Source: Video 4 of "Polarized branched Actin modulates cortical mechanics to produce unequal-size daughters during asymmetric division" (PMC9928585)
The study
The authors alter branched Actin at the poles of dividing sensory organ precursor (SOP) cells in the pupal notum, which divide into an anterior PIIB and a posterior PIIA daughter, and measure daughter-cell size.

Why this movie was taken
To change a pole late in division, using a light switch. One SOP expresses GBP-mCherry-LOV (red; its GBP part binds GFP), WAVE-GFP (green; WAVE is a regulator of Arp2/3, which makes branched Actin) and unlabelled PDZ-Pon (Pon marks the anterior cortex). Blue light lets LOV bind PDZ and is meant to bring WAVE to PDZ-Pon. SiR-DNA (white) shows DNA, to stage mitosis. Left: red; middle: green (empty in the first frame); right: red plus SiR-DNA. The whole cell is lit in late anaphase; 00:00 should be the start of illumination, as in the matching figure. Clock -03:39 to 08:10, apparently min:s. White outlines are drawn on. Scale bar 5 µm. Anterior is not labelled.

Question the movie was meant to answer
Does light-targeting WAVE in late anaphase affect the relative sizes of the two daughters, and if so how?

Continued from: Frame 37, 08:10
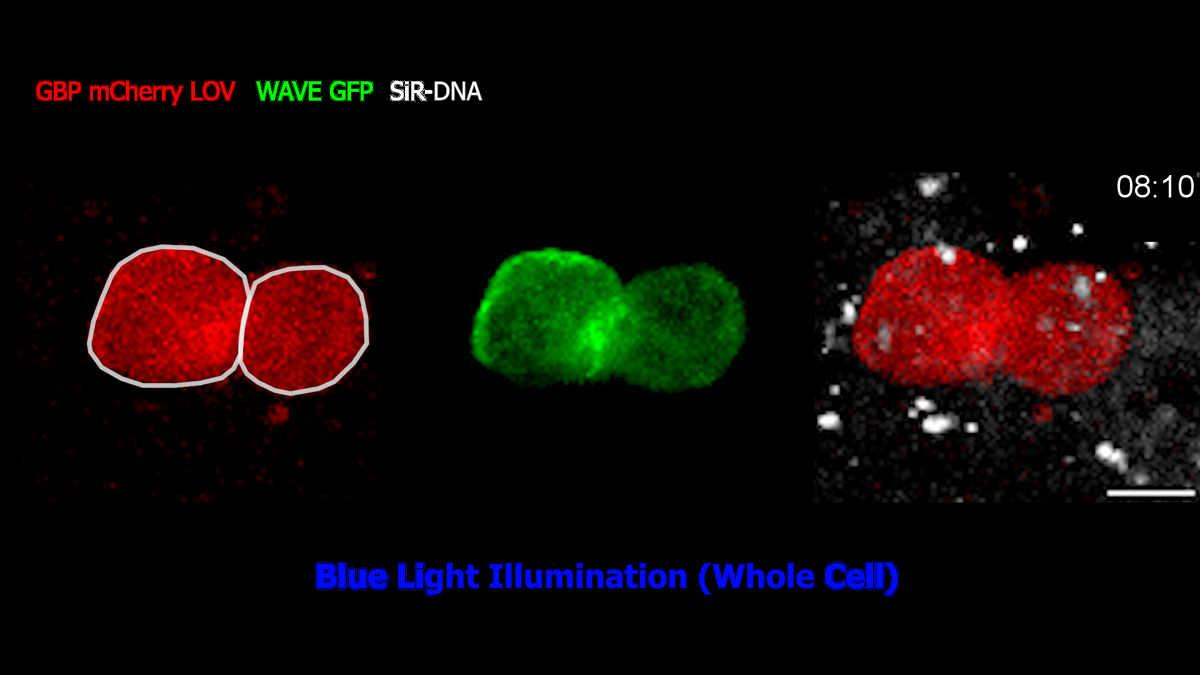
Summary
A sensory organ precursor divides into two daughters whose sizes depend on furrow position and on how each polar cortex resists or yields to pressure. Here the light switch is meant to capture WAVE at Pon-marked anterior cortex, where Arp2/3 could build extra branched Actin. Actin itself is not shown.

The cell holds a metaphase plate until about -01:31, resolves paired chromosome groups at about -01:13 and reaches late anaphase by -00:19. GBP-mCherry-LOV stays cytoplasmic until then. At 00:00 it forms a rim at one pole beneath a stronger WAVE-GFP crescent, consistent with docking on PDZ-Pon, so that half is probably the future PIIB. The furrow cuts in first from the crescent side and the far side catches up. Two daughters are distinct by 03:24, when WAVE-GFP nearly encircles the probable PIIB and their areas match to within about 10%. WAVE-GFP then weakens at the pole, stays strong on the flank that furrowed first, and gathers at the daughter contact, bright by 06:07. By 08:10 the crescent-bearing daughter is clearly larger in this plane.

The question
The movie answers partly. The daughter that recruited WAVE ends larger: its outline at 08:10 is about 9 by 8 µm against 7 by 7 µm, roughly 40% more area, or 25-30% by the GBP-mCherry-LOV signal. If it is PIIB, as the Pon-directed crescent at 00:00 implies, the usual asymmetry is reversed. In the study's unmanipulated division (Supplementary Video 1) the anterior profile is already about 0.6 of the posterior one once the furrow is well in; here the halves stay nearly equal through ingression and then reverse. Permanent anterior WAVE targeting (Supplementary Video 2) enriches Actin there and ends with a similar ratio, near 1.3. Chromosomes had separated before recruitment and furrowing was only beginning, so polar WAVE can probably still bias size that late. Causation is not shown: this is one cell in one plane, without an unlit control of the same genotype, an anterior label, an Actin reporter or a pre-light WAVE-GFP image.

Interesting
First, equality replaces the usual asymmetry early, but the reversal appears mostly after the daughters look separate, between about 05:26 and 08:10. The sister's profile shrinks first and the probable PIIB's expands later. Cytoplasm may pass through an open bridge, or the daughters may swell, shrink or tilt differently. Higher WAVE-GFP in one half does not argue against exchange, because it was present by 01:21 with the furrow still wide. My confidence is moderate for the timing and low for the cause; volumetric imaging and photoactivating a cytoplasmic tracer in one daughter would test it.

Second, the furrow ingresses first from the crescent side, which was already flattening before light, whereas both sides furrow nearly evenly in Supplementary Video 1. The ring may be anchored or loaded unevenly by neighbours or by cell polarity, with WAVE at most adding to the bias. I am fairly sure of the one-sided start in this plane; myosin imaging in lit and unlit cells, with neighbours cut by laser, would test the cause.

Third, WAVE-GFP appears in a patch near the last-closing side, then along the contact, while the pole dims from about 02:43 and the bright flank fades only at the end. It could support a young junction, follow PDZ-Pon or mark the midbody. The new contact signal is clear, its source and meaning uncertain; labelling Pon, Actin and a midbody marker, with and without LOV, would separate these.

